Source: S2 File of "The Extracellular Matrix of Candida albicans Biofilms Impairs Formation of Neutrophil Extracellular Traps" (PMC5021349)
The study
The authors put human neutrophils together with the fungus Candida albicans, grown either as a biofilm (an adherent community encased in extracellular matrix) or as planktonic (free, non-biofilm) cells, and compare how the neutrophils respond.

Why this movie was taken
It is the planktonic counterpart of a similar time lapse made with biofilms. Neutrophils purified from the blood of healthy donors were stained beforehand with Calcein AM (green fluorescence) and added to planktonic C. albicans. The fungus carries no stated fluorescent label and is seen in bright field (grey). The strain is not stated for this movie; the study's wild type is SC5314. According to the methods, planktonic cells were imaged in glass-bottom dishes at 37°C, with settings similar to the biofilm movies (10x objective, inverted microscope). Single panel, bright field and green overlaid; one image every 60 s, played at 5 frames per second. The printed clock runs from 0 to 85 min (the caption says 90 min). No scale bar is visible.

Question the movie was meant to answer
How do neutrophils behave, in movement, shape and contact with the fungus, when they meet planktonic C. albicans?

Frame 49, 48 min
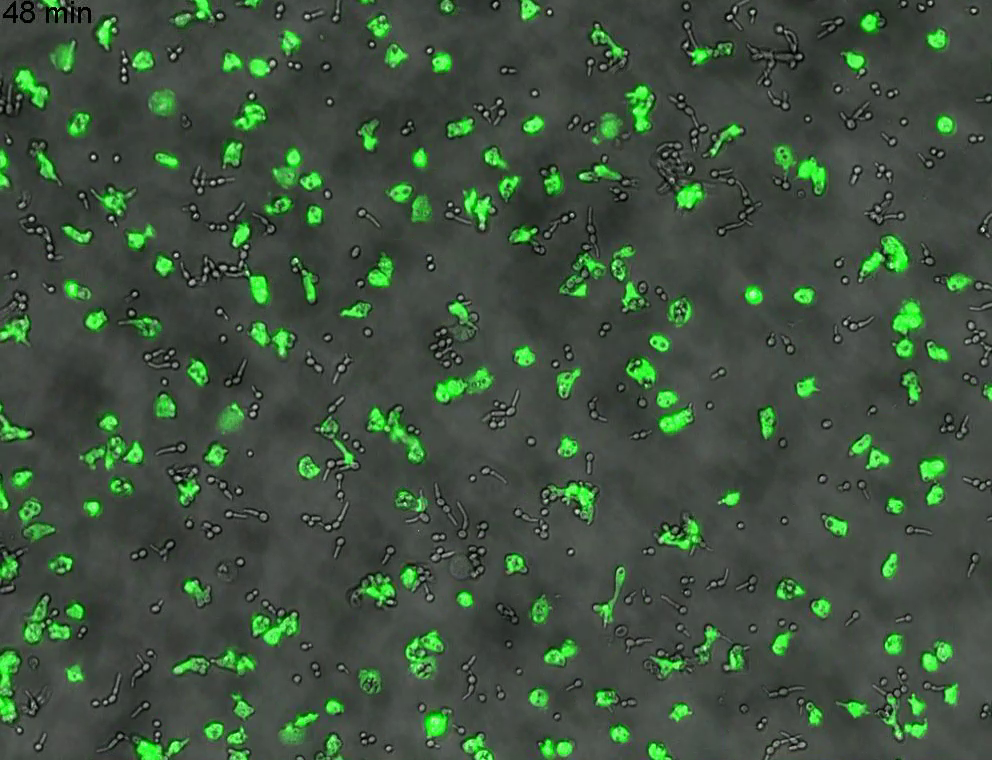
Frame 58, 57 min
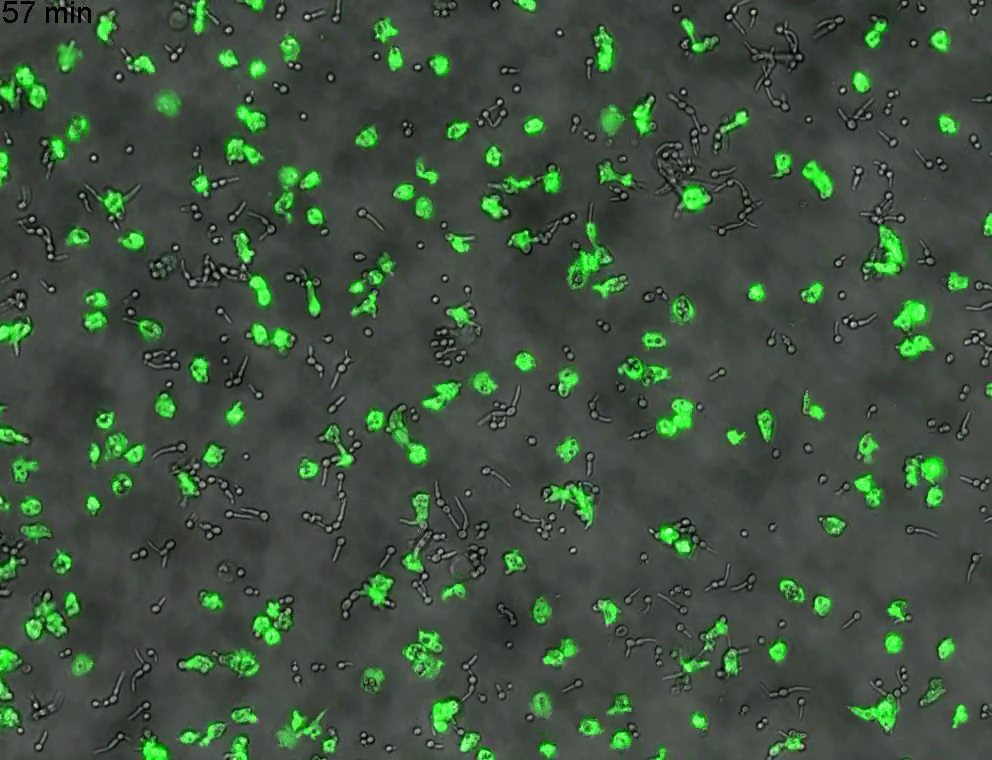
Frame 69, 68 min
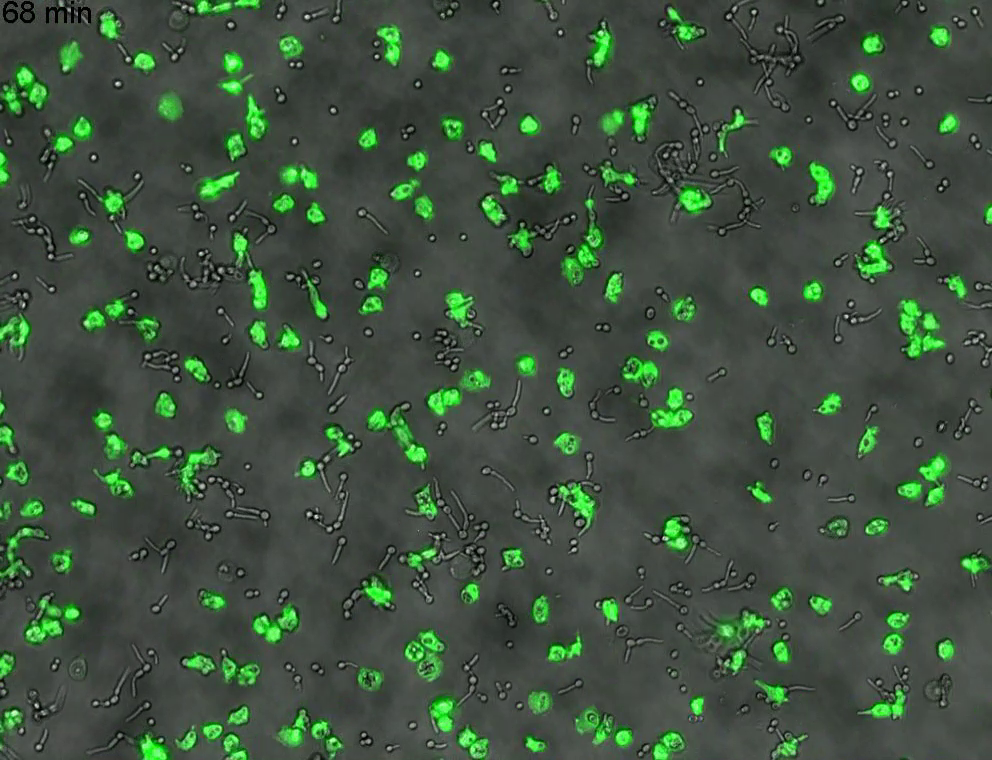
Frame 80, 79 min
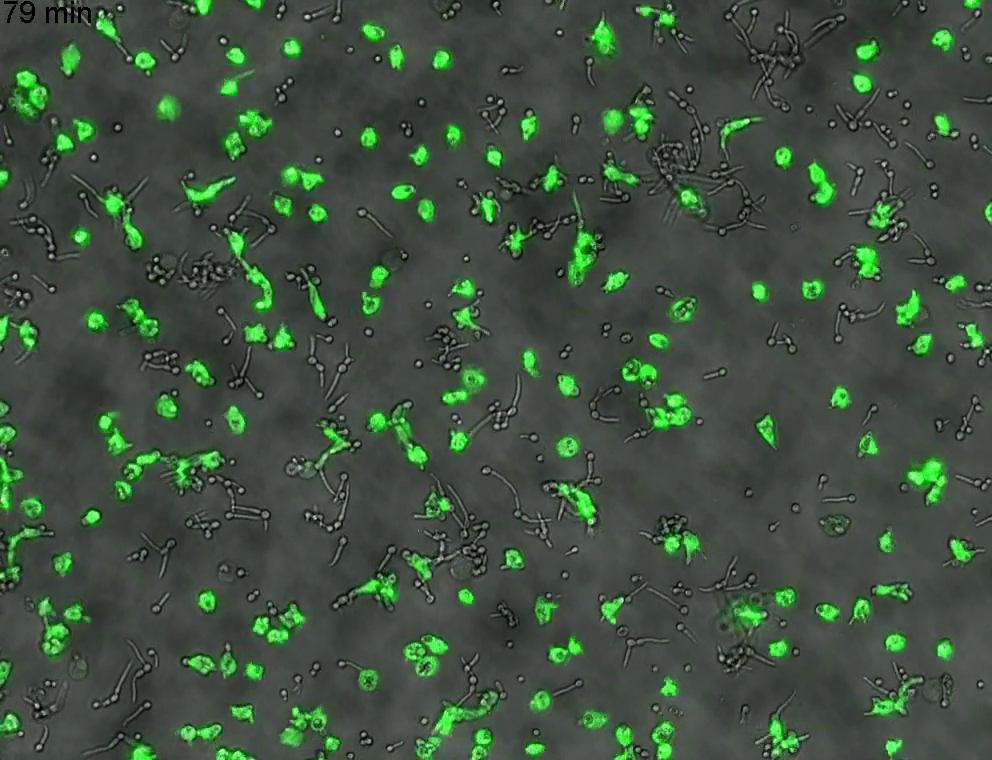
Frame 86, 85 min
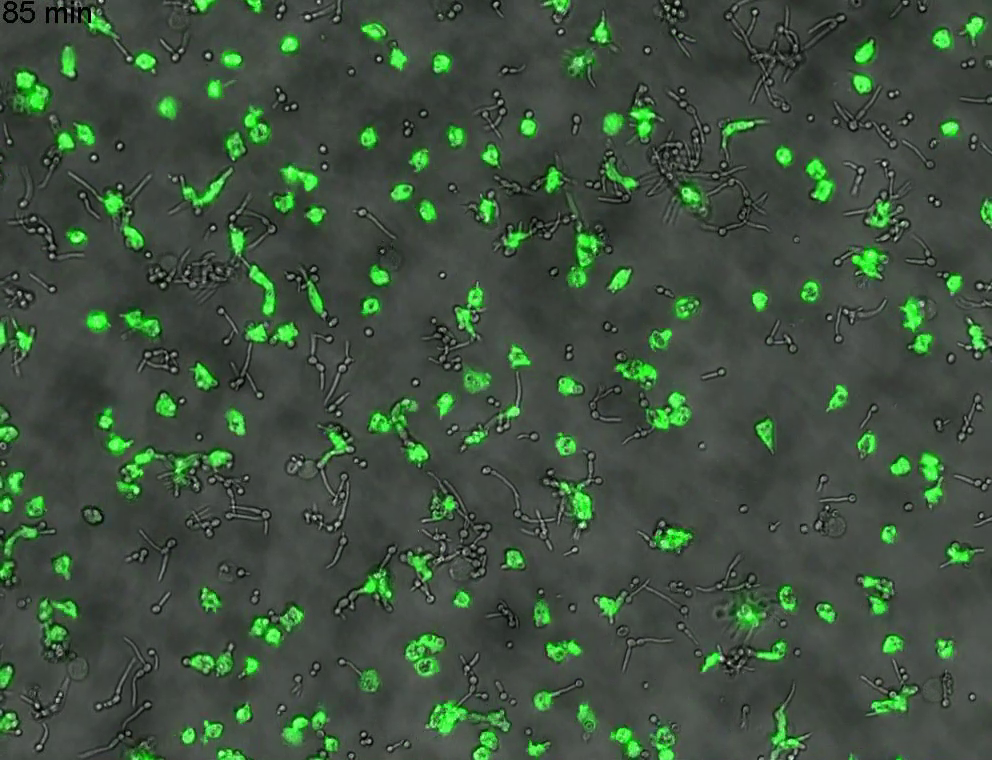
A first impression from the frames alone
Yeasts released from a ruptured neutrophil are round and tubeless while many free neighbours have germinated. Seen: this neutrophil dims from about 51 min and opens at 57 min. About five round yeasts then lie beside its pale remnant, at a time when many free fungi carry tubes several yeast diameters long. The gaps in intact neutrophils also stay rounded. Inference: the phagosome probably restrains germination without needing the cell to survive. Counter-evidence in the same frames: some free yeasts and pairs never form tubes either, so neutrophils may simply have swallowed non-germinating yeasts more easily. The useful follow-up is whether freed yeasts resume growth, which would separate arrest from killing.

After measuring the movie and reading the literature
Fungi freed from a burst neutrophil are short
In one movie, one human neutrophil that had swallowed about six Candida bodies, one already sprouted, broke open at 57 min and none of the bodies had a long tube, whereas most free fungi around it did; whether they were paused, killed or simply slow was not tested.

What is missing comes first: there is no viability marker, no oxidase block and only one planktonic movie, and the two other movies show mature biofilm. The cause therefore stays untested.

In this dish Candida albicans yeasts sprout tubes over 85 minutes while human neutrophils swallow some of them. The first reader saw one neutrophil fade, burst and leave round, tubeless yeasts, and proposed that the phagosome restrains germination without needing a living host.

The burst is real. Between clock 49 and 58 min this one cell loses about 94% of its green signal while others do not dim, and about six bodies already visible inside end up beside a pale remnant.

Its history is less simple. It took about four or five round yeasts at 13-19 min, and at 39-41 min a yeast that already carried a lengthening tube. At release none of the six shows a long tube. Later, two of the six look longer, one about 11-12 px and one about 13-15 px. They also settle and turn, so this may be growth or a tube tipping into view. "Round and tubeless" holds at release only.

Free fungi did more. About 24 of 31 trackable ones had tubes by 57 min, and about 6 of 7 unbudded singles; a random sample gives about 51 of 70. One free yeast with a similar tube, picked after looking, reached 28-30 px, against at most about 15 px in the released group. But between 5 of 31 and 19 of 70 free fungi had no tube, and an automatic census that missed thin tubes put tubeless fungi in the majority.

Of 11 sites looked at, contents could be traced in three, and in three of three there was no long tube at release. Each has a weakness. At (300,468) the swallowed yeast was not visibly lengthening before uptake, and only six minutes follow its release. At (455,570) the pairs hardly changed for about 35 minutes, but a pair left outside the cell stayed short too, and a rod of unknown origin appeared later. Against the reading, one neutrophil has two tubes growing out of it.

I favour slowed elongation inside these neutrophils at about 60%; that the restraint outlasts the host is weaker, about 35%. Slow or clumped fungi, hidden tubes and killing all remain open.

The paper does not describe this in the parts read. Repression of filamentation by neutrophils is in print (PMC3528649), while PMC3809565 reports neutrophils killed by hyphae growing inside. What is left is a small case of fungi still short after host rupture.

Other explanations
1. Selective uptake of, or a clump of, slow or non-germinating fungi, about 25% as sole cause. For: 5 of 31 to 19 of 70 free fungi are tubeless; the target's yeasts came from one clump, so they are not independent; the (300,468) yeast was not visibly lengthening before uptake; the outside pair at (455,570) stayed short too. Against: the target's uptake at f14-20 came before most singles had sprouted, and its last yeast was lengthening before uptake (line profile 4.0 px at f24 to 8.5 px at f38).
2. Killed rather than restrained, about 40% for at least some (overlaps with the main reading). For: swollen pale body at (300,468); Fig 1A shows about 63% inhibition of planktonic cells in bulk. Against: possible late elongation. No viability dye.
3. Tubes folded or out of focus, about 25% as main cause at f58. For: the tube-bearing yeast shows no visible tube at f58, and a rod comes into view at f78-86. Against: no body reaches the free tube length by f86.
4. Bodies outside before f57: rejected.
5. Bleaching or focus causing the dimming: rejected.

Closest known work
Nearest opened: PMC3528649 (passages). It states that neutrophils repress filamentation and that C. albicans internalised by neutrophils stayed in the yeast form. Same: short fungi inside human neutrophils. Left as new: only that in this movie fungi are still short when the host breaks open, and for a while after.
PMC3809565 (passages): live video of PMNs; cites Ermert et al 2013 (not opened; not found in search) that hyphal onset and escape are inhibited inside human neutrophils. Its own result goes the other way: 100% of PMNs with 3 or more fungi were killed following continued hyphal growth inside. Here 1 cell with about six fungi broke open without visible hyphae.
PMC3789746 (abstract only): NADPH oxidase and containment limit filamentation in zebrafish.
PMC3430864 (abstract only): non-lytic expulsion from macrophages; host intact.
PMC10621835 (passages): fungal survival with human neutrophils; nothing on rupture in the passages read.

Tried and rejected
Automatic single/pair/elongated census: threshold missed thin tubes; it called 241 single, 104 pair and 80 elongated at f58, which would make tubeless fungi the majority; not trusted because visible tubes were missed, but it goes against the reading. Geodesic lengths: mostly NaN. Line-profile lengths: dark halos break the profile (e.g. 0.75 px for a visibly longer yeast at f14), so quoted lengths are by eye unless stated. Sites without traceable contents, not counted: (178,18), where two yeasts stay round f50-86 but engulfment is not shown; (230,572), angular body that may be a nucleus; (93,515), dimmed only at the end; (385,262), (70,665), (925,308), (672,18); (465,330), overlaps outside fungi.

